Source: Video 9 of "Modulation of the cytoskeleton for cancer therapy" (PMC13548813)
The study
The author develops computer vision software that detects and tracks fluorescent features of the cytoskeleton, mainly microtubules and actin, in live microscopy, with the aim of studying drug action and resistance in cancer.

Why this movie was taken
It belongs to a set illustrating speckle detection. In fluorescent speckle microscopy only a small fraction of tubulin or actin subunits is labelled, so chance clusters of fluorophores appear as dots (speckles) that serve as marks on the polymer. The frames are processed, not raw: a difference-of-Gaussians band-pass filter, negative values clipped to black, background masked out, and local maxima tested against noise. Grey or white spots are the speckle areas; brightness is filtered signal. Single panel, 304 frames, 480 by 368 pixels, no printed clock or scale; frame interval unknown. The text does not state the specimen, labelled protein or treatment; a mitotic spindle is likely from the paper's context but unconfirmed.

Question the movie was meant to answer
Where are speckles detected, and how do they move, appear, disappear or change in brightness over time?

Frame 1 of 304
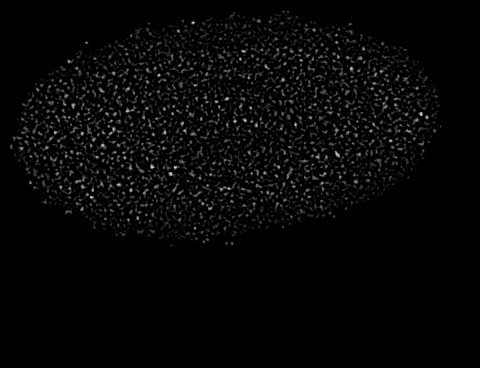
The polymer being filmed is probably the microtubule array of a spindle: in the paper's unfiltered companion movie of this same field it forms a long ellipse, brighter toward both ends and dimmer across the middle. Neither the specimen nor the labelled protein is confirmed. In spindles studied elsewhere, thousands of short, overlapping microtubules form two antiparallel arrays. New filaments nucleate near chromatin and along existing microtubules, kinesin-5 slides antiparallel filaments apart, and depolymerization near minus ends helps keep length constant while the lattice flows poleward. Individual microtubules turn over within tens of seconds, so a steady shape hides constant renewal.

Sparse labelling exposes that renewal. A speckle fixed in the lattice should travel with its filament, appear when labelled subunits assemble and vanish when they leave, though bleaching or focal drift can mimic loss.

At this moment the structure is assembled and densely populated from tip to tip, with scattered brighter speckles where more fluorophores probably cluster by chance or where several filaments overlap. The polymer is narrower than the speckled area: its bright body in the companion movie spans about three-quarters of the masked width, so spots along both long margins are probably noise. No speckle-free chromosome plate or sharply focused pole stands out, but filtering removes the broad intensity differences that would reveal polymer density. Some speckles merge into short, variously oriented chains, so filament direction cannot be read from them. One frame cannot establish flow or turnover.

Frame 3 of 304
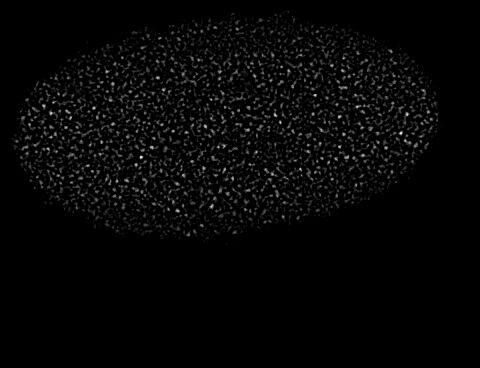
The array keeps its form, and much of its speckle pattern now carries over from one frame to the next, as marks held in polymer should. From frame 2 to frame 3 the pattern stays recognisable across the interior, with speckles in each half displaced slightly toward their own end by a fraction of a speckle's width. That is a first hint of lattice moving both ways, although one step is too short to rely on.

Frame 1 is different: none of its bright speckles, including a close group in the interior, has a counterpart in frame 2. So complete a break is unlikely to be ordinary turnover when the very next step preserves so much. In the unfiltered companion movie the array also lengthens by about 2% and turns by about 1.5° between those two frames, so acquisition probably paused after frame 1, long enough for the marks to be renewed or carried away.

The part of the pattern that still changes from frame 2 to 3 could be camera noise shaped into spots by the filter, unbound fluorescent subunits, or subunits that have joined and left the polymer. Noise probably dominates, because turnover should not scramble faint spots while bright ones hold. The blunt outline says little about the poles, since the mask draws it.

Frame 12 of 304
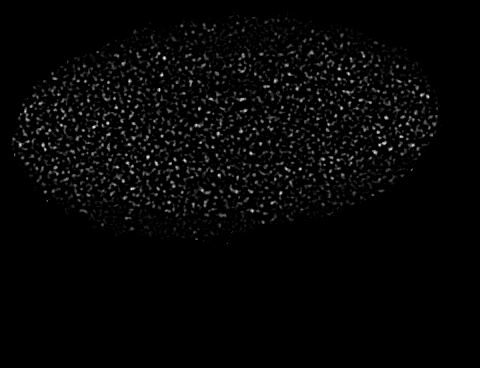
The polymer lattice now flows toward both ends, as a bipolar spindle's should. Speckles followed through frames 3 to 12 creep outward in each half at about 0.1% of the structure's length per frame, and close to nine in ten of them move toward the nearer end. Diffusing subunits or camera noise would not keep such a direction, and specimen drift cannot carry the halves apart. Kinesin-5 sliding of antiparallel microtubules could drive it, though no motor is visible. The two ends also shift sideways in opposite directions, so the whole array turns slowly in its plane, by about 1.5° over these frames.

By frame 11 the speckles also hold better from frame to frame and stand out as fewer, rounder and brighter spots, while both long flanks look a little fainter. Background in the unfiltered companion movie falls at the same moment, so a change in exposure or detection explains this better than new assembly. With less noise, it becomes clearer that the polymer-rich region is narrower than the masked outline.

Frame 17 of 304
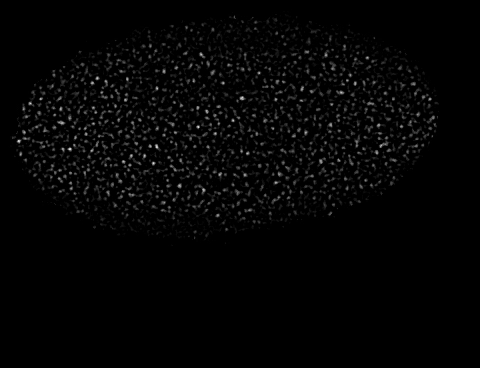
The polymer keeps flowing toward both ends at similar rates. Over these five frames the typical speckle in the half with the clearest tracks moves outward by about 0.5% of the structure's length, and the typical one in the opposite half by about 0.35% the other way. Several bright first-half speckles can be traced through all six frames and advance 0.3–0.8%, while a bright speckle in the opposite half advances about 0.3%. Opposed motion rules out whole-specimen drift. In spindles studied elsewhere, kinesin-5 sliding, coupled to minus-end depolymerization, moves lattice poleward like this.

A bright speckle just past mid-length moves about 0.5% toward the farther end, against most of its neighbours. Microtubules of opposite polarity probably interdigitate there, which is what a sliding motor would need to work on. Speeds still vary from speckle to speckle, and one at the first half's margin moves less than most.

Brightness changes while tracks persist: one creeping speckle dims after frame 14 as a nearby one strengthens, and a bright cluster near the far end fades. Subunit loss and gain would do this, but so would bleaching, filaments crossing, or small focus changes.

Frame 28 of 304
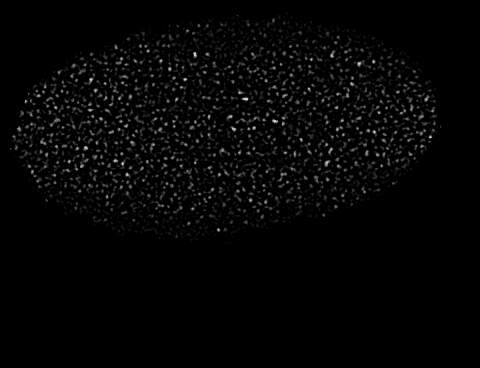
The polymer flows steadily toward both ends. In the half with the clearest tracks, one speckle survives all eleven frames and travels about 1.5% of the structure's length outward, and the typical speckle there covers about 1.2%. In the opposite half the typical speckle moves about 1% toward its own end over the same frames, with one bright mark covering 1.6%. Nearly symmetric, opposed transport is what sliding of antiparallel filaments should produce, and specimen drift cannot imitate it, although no motor is visible.

Speckles also turn over during transport: one is bright through frame 21 but gone by 23, while another persists from about 19 to 26, then fades. Filament disassembly probably contributes, though bleaching or focus could do the same. A few bright, elongated speckles stand out near mid-length in frame 28. One of them was already present in frame 26 and bright by 27, so it marks polymer or a slow-moving fluorophore cluster rather than noise. Another has no counterpart in frame 27, and only its persistence could separate new assembly from something briefly in focus.

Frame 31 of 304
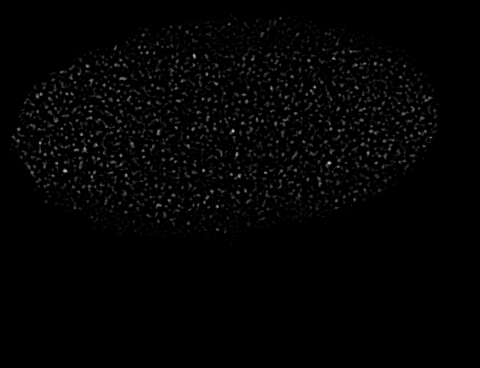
The polymer keeps flowing toward both ends while the whole array shifts slightly sideways. In the half with the clear tracks, an interior pair keeps its spacing while creeping toward the nearer end through frame 30, and two other speckles continue that way to frame 31. In the opposite half the typical speckle moves about 0.3% of the structure's length toward its own end in these three frames, and one bright mark covers roughly 0.5%. Speckles in both halves share a sideways step of about 0.3%, which is drift of the specimen or array; their opposed axial motion is not. A bright speckle just past mid-length moves about 0.3% toward the farther end, at the ordinary pace of the lattice, as expected where opposing arrays overlap.

Of the elongated mid-length speckles, one flashes in frame 28 and is lost by 30, while the other, traceable since 26, weakens in 29 and fades by 30. Brief binding, focus or rapid turnover could explain them, and neither marks lasting assembly. The overall dimming in frames 29 and 31, with partial recovery between, has no match in the unfiltered companion movie and probably reflects how each frame's brightness was rescaled, so it does not report disassembly.

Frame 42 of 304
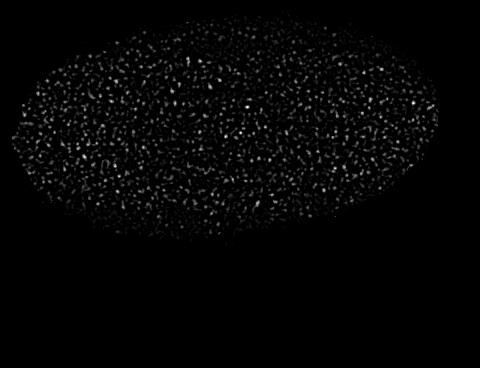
The polymer continues its poleward flow in both directions, which makes a bipolar spindle the best reading, though specimen and label are unconfirmed. In the half tracked earlier, a bright speckle persists from frame 31 to 42, moving about 1.4% of the structure's length toward its end while angling inward. Over the same frames, a speckle in the opposite half travels about 1.3% toward the other end, dimming after frame 35 but remaining traceable. Typical speckles do the same, about 1.3% one way and 0.9% the other.

The array also turns slowly and shifts sideways, most strongly in the opposite half, where tracks drift by more than 1% across the axis. Some of the first speckle's inward angle comes from this motion, so it is weak evidence that its filament converges on a pole.

Just past mid-length, in the opposite half, another speckle moves toward the farther end from frames 35 to 42. Oppositely oriented microtubules therefore probably interdigitate there, giving motors such as kinesin-5 something to slide.

This speckle dims at frame 38 and recovers by 40, so brief dimming alone need not mean disassembly. The widespread brightening in frames 35 and 42 likewise says little about assembly.

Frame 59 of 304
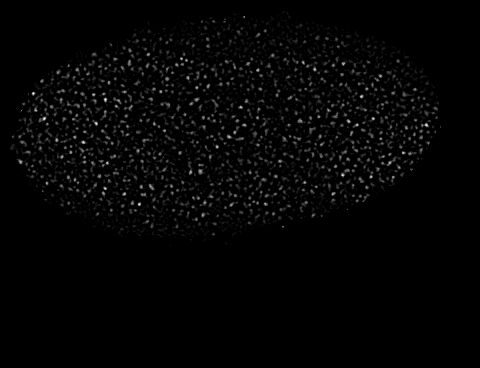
The polymer keeps flowing toward both ends, at matching rates in the two halves. In the opposite half, a well-placed speckle moves about 1.4% of the structure's length toward its own end from frames 51 to 59, while an interior speckle in the first half moves about 1% the other way over frames 48 to 59. These differ, but across all traceable speckles each half moves outward at about 0.1% of the structure's length per frame, so symmetric sliding needs no correction for drift. The speckle just past mid-length also keeps travelling toward the farther end, so opposed filaments probably still interpenetrate there.

Lattice near the ends moves somewhat more slowly, by roughly 15% in both halves, and two speckles close to the first half's end move only 0.3–0.4% over frames 48 to 59. In frog-egg extract spindles, lattice flow slows near the poles, perhaps because dynein clusters minus ends there; the same could apply here. In the unfiltered companion movie the array is by now about 7% longer than in frame 2 and its tips reach the mask, so some sliding probably goes into lengthening while the rest is absorbed by loss at minus ends. The general dimming at frame 56 recovers by 59, so it does not report disassembly.

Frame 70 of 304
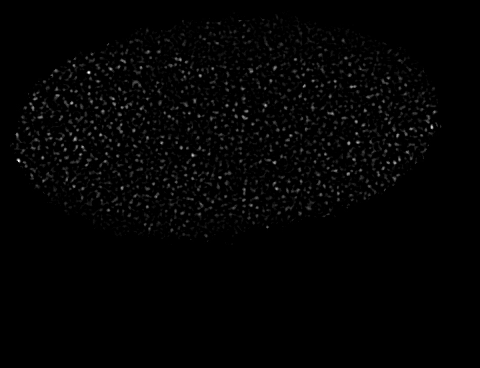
The polymer keeps flowing toward both ends with nearly equal motion in the two halves. In the opposite half, an interior speckle advances steadily toward its end by almost 2% of the structure's length over these eleven frames, and the typical speckle there covers about 1.2%. In the first half the typical speckle moves about 1% the other way, and several bright ones cover 1.4–1.9%. This fits opposed lattice transport by sliding, with little or no drift along the axis.

Behaviour near the ends differs from the interior. A speckle at the first half's margin lasts throughout and brightens but moves only about 0.4%, whereas one near the opposite end advances about 1.3%. Taken over many speckles, lattice near either end moves roughly a quarter more slowly than the fastest interior lattice. Slowing at both ends is hard to blame on drift and suits minus-end clustering near poles, although the single marginal speckle may also be affected by the mask edge.

The interior speckle dims as it travels, but most others dim too, so bleaching, focus or intensity scaling could explain this without disassembly. The bright spot of frame 70 in the first half was already present, less bright, in frame 69, and must persist before it counts as assembly.

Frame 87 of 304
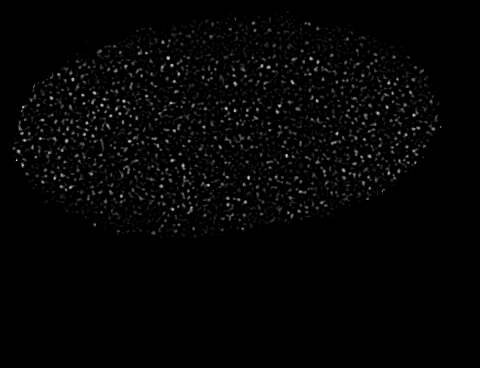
The polymer keeps flowing toward both ends while labelled sites come and go along it. The brightest first-half speckle of frame 70 lasts to about frame 79, creeping outward by about 1% of the structure's length as it dims, so it was a real mark rather than noise. A neighbour deeper in this half shifts by about 0.8% from frames 76 to 81. In the opposite half the typical speckle moves toward its own end by about 1.1% over frames 76 to 87, the same pace as the first half, so sliding stays symmetric. The array scarcely turns or shifts sideways over these frames, which makes the opposed axial motion especially clear.

A speckle at the first half's margin creeps outward by about 0.5%, then fades by frame 87. Lattice near the ends still moves more slowly than the interior; the fading would fit subunit loss near minus ends, but also bleaching or focus.

Just past mid-length, a speckle becomes conspicuous at frame 81 and remains traceable to 87, a better candidate for new assembly than earlier flashes. The general brightening at frame 87 is too widespread to count.

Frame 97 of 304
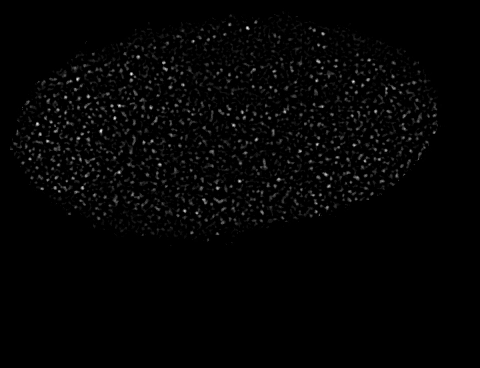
The polymer keeps flowing toward both ends while the whole array shifts sideways. Three interior speckles in the half with the clearest tracks creep outward together, two of them by about 0.7–1% of the structure's length from frames 92 to 97. In the opposite half the typical speckle moves about 0.6% toward its own end from frames 90 to 97. The first half now looks a little faster, which a slight drift along the axis would explain without any change in sliding. A deeper neighbour hardly moves along the axis from 92 to 95, as expected where filaments sliding in different directions or at different speeds lie side by side. One moving speckle brightens steadily to become among the brightest by frame 97; new labelled subunits, crossing filaments or better focus could each do this.

Near a flank just past mid-length, a speckle moves toward the farther end, consistent with interpenetrating arrays. Speckles in both halves share a sideways shift of roughly 1% over these ten frames, so the array drifts as a body, yet their axial motions remain opposed.

Bright spots confined to frame 90, 92 or 94 do not establish assembly, and the general dimming at 90 recovers.

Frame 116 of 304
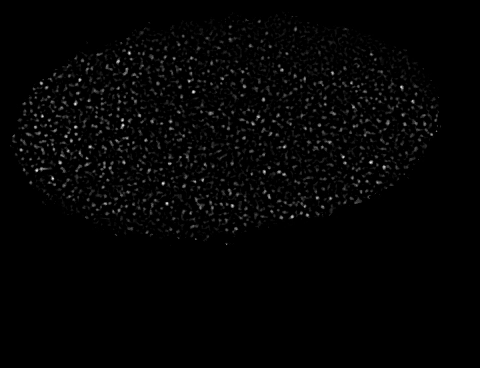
The polymer keeps flowing toward both ends, along some of the longest, steadiest tracks so far. One first-half speckle stays bright from frame 103 to 116 and advances a little each time, covering about 2% of the structure's length. A labelled site on a stable filament should behave this way. In the opposite half, several speckles cover 1.6–1.9% toward their own end over the same frames, and the typical one about 1.4%, so sliding remains symmetric. Another first-half speckle, bright at frame 97, creeps about 1.3% outward by 107 as it dims, then is lost to bleaching, focus or disassembly.

The array is turning in its plane again, by about 2° from frames 97 to 116, with its two ends shifting sideways in opposite directions. A flank speckle near the first half's end moves about 1.7% outward while angling by as much toward the long axis. Most of that angle matches the turning of this end, so it cannot be taken as a filament converging on a pole. Its axial pace approaches the interior one's, so slow lattice near this end does not hold everywhere.

A close interior pair barely moves from 113 to 116, so speeds probably vary locally. The general dimming at 107 recovers, so it does not report disassembly.

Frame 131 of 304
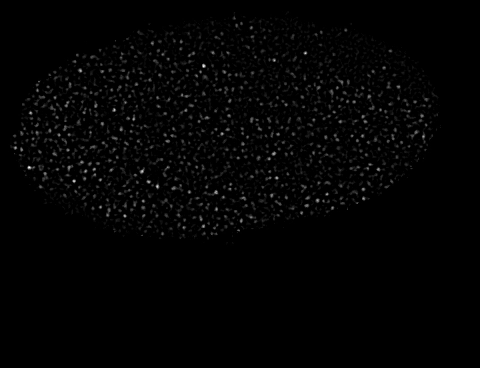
The polymer shows opposed transport while the whole array turns. In the opposite half, an interior speckle moves about 1.9% of the structure's length toward its own end from frames 116 to 131, and typical speckles cover about 1.5% outward in either half. Two speckles on a flank just past mid-length keep their spacing and travel about 1.8% the other way by frame 126. Oppositely oriented microtubules probably interdigitate there, allowing kinesin-5-like motors to slide them apart, though no motor is visible.

Opposite-half tracks share a sideways shift toward that flank, while first-half speckles near their end hardly shift. That pattern is rotation of the array, about 1° here, together with some drift, rather than local widening. It carries polymer away from the other flank of the opposite half, where bright speckles thin out between frames 107 and 131 and leave a fine, noise-like texture. The unfiltered companion movie shows this half's tip swinging out of the fixed mask, so the fading there is displacement, not disassembly. The flank pair reaches the masked edge, so its loss need not mean disassembly either.

A bright interior speckle in the first half dims by frame 121. A mid-length speckle flares at 126, then dims almost in place, suggesting transient binding, filament overlap or focus rather than lasting assembly. The general dimming at 121 recovers.

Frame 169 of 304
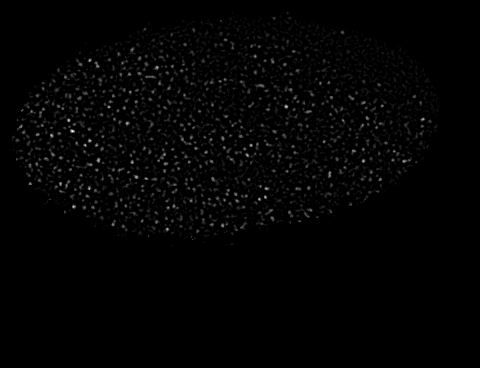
The array keeps its bipolar flow while its labelled sites are replaced and the whole body swings. None of the bright interior speckles of frame 131 can be followed to frame 169, and the brightest is gone by 137. Once flow is followed, the speckle pattern loses about half its resemblance in some eight frames and most of it in twenty-four, so microtubule turnover could renew the marks over this 38-frame interval. Bleaching alone would deplete them, yet new bright ones keep appearing, including a group near the first half's end from frame 156. Assembly probably contributes, although filtered noise also helps keep the spot density up.

Flow does not weaken. From frames 156 to 169 the typical first-half speckle moves about 1.4% of the structure's length outward and the typical opposite-half one about as far the other way; one past mid-length covers about 1.2% toward the opposite half's end.

One flank of the opposite half becomes clearly fainter, with bright speckles largely gone from its outer part by frame 169. The companion movie shows why: the array turns by a further 2–3° and drifts sideways by almost 2% of its length, carrying this half's tip beyond the fixed mask and leaving the flank outside the polymer. Selective disassembly is not needed. The widespread brightening at 137 is transient.

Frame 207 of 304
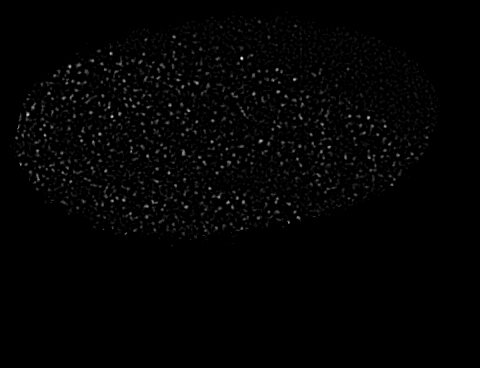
The array continues to swing, so one flank of the opposite half empties as polymer moves away from it. The faint area already clear at frame 169 extends toward mid-length through frames 188 and 201, and by 207 runs from near mid-length almost to the tip, leaving only fine, noise-like texture. In the unfiltered companion movie the array stays intact; it turns by about 1.5° more, drifts sideways by about 1.6% of its length, and its tip lies outside the fixed mask. Bleaching and selective depolymerization therefore do not explain the loss.

Flow continues in both halves as this happens. A bright speckle near the first half's end creeps outward by about 1.5% of the structure's length from frames 182 to 194, and the typical opposite-half speckle moves about 1.1% the other way while shifting sideways with the swing. The transport machinery is thus carried along with the body.

The brightest spot of frame 207 lies just past mid-length, next to the emptied flank. It can be traced back to about frame 201 and holds nearly the same place, brightening at 202 and again at 206–207. It therefore marks polymer rather than a noise flash, though brightening alone cannot separate added subunits from focus or overlapping filaments.

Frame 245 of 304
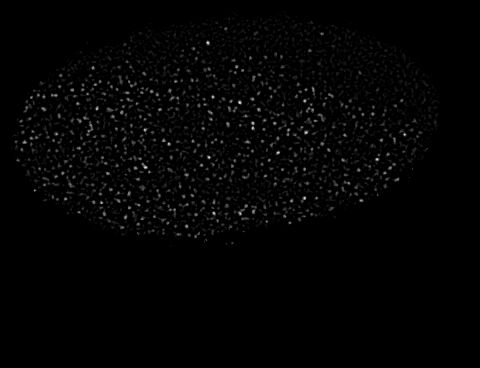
The array now swings back while drifting sideways as a body, so the faint zone moves along its flank. It runs along that side through much of the first half, where bright speckles sat at frame 207, and in the opposite half it retreats slightly, with speckles showing again toward the tip. In the unfiltered companion movie the rotation reverses after about frame 207, by about 3.5° by 245, and the array's centre shifts by about 2% of its length away from this flank. The far flank stays populated and the array intact, so disassembly is not the cause.

Flow continues both ways. One bright first-half speckle moves outward by about 2.4% of the structure's length from frames 220 to 232, dimming at 226 and recovering, about twice the typical pace, so individual filaments differ. It also edges away from the emptying flank, as the shift requires. Another covers roughly 1% from 213 to 220. The typical opposite-half speckle moves about 0.8% toward its own end over frames 220 to 232.

The bright spot of frame 207 just past mid-length lasts to about frame 222, moving some 1.5% toward the opposite half's end. With about twenty frames of history it is a labelled site on flowing polymer and one of the clearer opposing tracks, before it is lost to turnover, bleaching or focus.

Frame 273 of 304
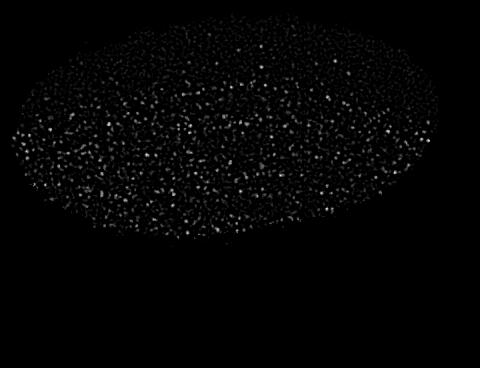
The array swings as a body while its lattice keeps flowing toward both ends. In the first half, a bright speckle survives from frame 245 to 264, travelling about 2% of the structure's length outward and about 3.5% away from the emptying flank. A neighbour shares that sideways motion before dimming by 259. Another speckle nearer the end drifts sideways by about 4% from 259 to 273, whereas one flank speckle in the opposite half shifts just over 1%, and one at that half's tip hardly shifts sideways. Sideways motion that grows toward the first half's end means in-plane rotation added to drift, which explains why the faint zone spreads along that half. The unfiltered companion movie shows the same, with a turn of about 5° and a sideways shift of more than 3% of the length by an intact array, so selective depolymerization is very unlikely.

Bipolar flow is again clear in simultaneous tracks: three opposite-half speckles advance about 1% toward their end from 264 to 273, as the first-half speckle near the end moves about 1% the other way. Rotation alone should not separate them like this, so opposed microtubule sliding probably continues at its earlier rate. The alternating dimming and recovery does not report turnover.

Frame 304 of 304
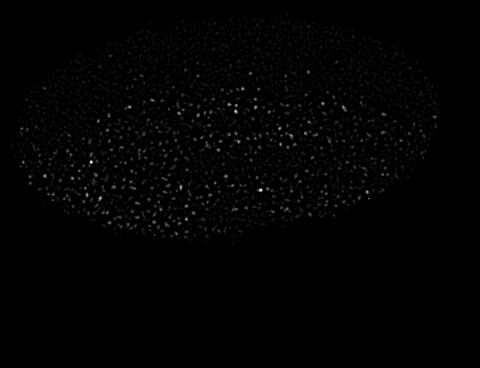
The array keeps swinging as its lattice flows toward both ends. From frames 278 to 289, one first-half speckle moves about 1% of the structure's length outward and just under 2% sideways, and another moves about as far the same way and 1.6% sideways. From 289 to 304, an opposite-half speckle advances steadily about 1.7% toward its own end but only 1% sideways. The same opposition holds at each moment: throughout these frames typical speckles in the two halves move apart, each at about 0.1% of the length per frame. Sideways motion that weakens along the array supports rotation, and the faint zone now reaches the first half's tip. In the unfiltered companion movie the array has turned by about 4° more, nearly back to its starting orientation, but lies displaced toward the populated flank.

A speckle near mid-length peaks at 283 and fades by 294. Frame 304's brightest spot can be seen from frame 302 at nearly the same site, brightening as it persists; the movie ends before it can be tested for assembly. The brightening at 299 and dimming at 304 affect the whole array and do not report turnover.

Overall, the speckles best fit a bipolar microtubule array, very probably a spindle, whose lattice flows outward while its marks are replaced. Its specimen, label and motors remain unconfirmed.

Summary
The labelled polymer is best read as a bipolar microtubule array, very probably a spindle; the paper's unfiltered companion movie of the same field shows a spindle-shaped body, brighter toward both ends. In spindles studied elsewhere, new filaments assemble throughout while motors and minus-end disassembly carry the lattice poleward, so a steady shape conceals constant renewal. Here, frame 1 is separated from the rest by an apparent pause. From frame 2 to 304, speckles in the two halves move toward opposite ends at nearly equal, nearly constant rates of about 0.1% of the masked length per frame, slightly slower near both ends. Once this flow is followed, the pattern loses half its resemblance in about eight frames, although some speckles last twenty or more. Meanwhile the array lengthens by roughly 15%, mostly before frame 116. It turns by about 14° up to frame 207 and then swings back while drifting sideways. Because the mask is fixed, this empties one flank, first in the opposite half (about 107–207), then along the first half by 304. The specimen, the label and any motor remain unconfirmed.

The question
Speckles are detected throughout the masked ellipse, but not all report polymer: the outer margins, and the flank emptied late in the movie, contain mostly noise-like spots. Movement is answered best: opposed flow toward the two ends is present in every interval, with rotation and sideways drift added. Appearance and loss are visible, as in the speckle just past mid-length traced from about 201 to 222, but assembly and disassembly cannot be separated from bleaching, focus or noise. Brightness changes often affect the whole array and recover (frames 29–31, 56–59, 107, 121) without a match in the unfiltered movie, so they probably reflect rescaling and do not measure turnover. Without scale or frame interval, real speeds and lifetimes are unavailable.

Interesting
First, around and just past mid-length, speckles moving in opposite directions share the same region throughout frames 12–169, so antiparallel filaments interpenetrate there. Confidence is high for the opposed motion, moderate for sliding as its cause. Kinesin-5 inhibition would test it.

Second, the lattice of each half moves outward faster than the tips do: during frames 2–116 the halves separate at roughly twice the rate at which the array lengthens. Some lattice is therefore probably lost near minus ends while the rest of the sliding lengthens the array. Confidence is moderate, because threshold and tilt affect length. Flow also slows by roughly 15–25% near both ends, as if minus ends cluster there; a pole marker and dynein inhibition would help.

Third, the emptying flank (107–304) is displacement of an intact array beyond a fixed mask. Confidence is high, since the unmasked movie shows the turn and its reversal. What turns it is unknown: flow in the surrounding fluid, stage drift or pulling on the array are all possible, and fixed beads beside the array would separate them.

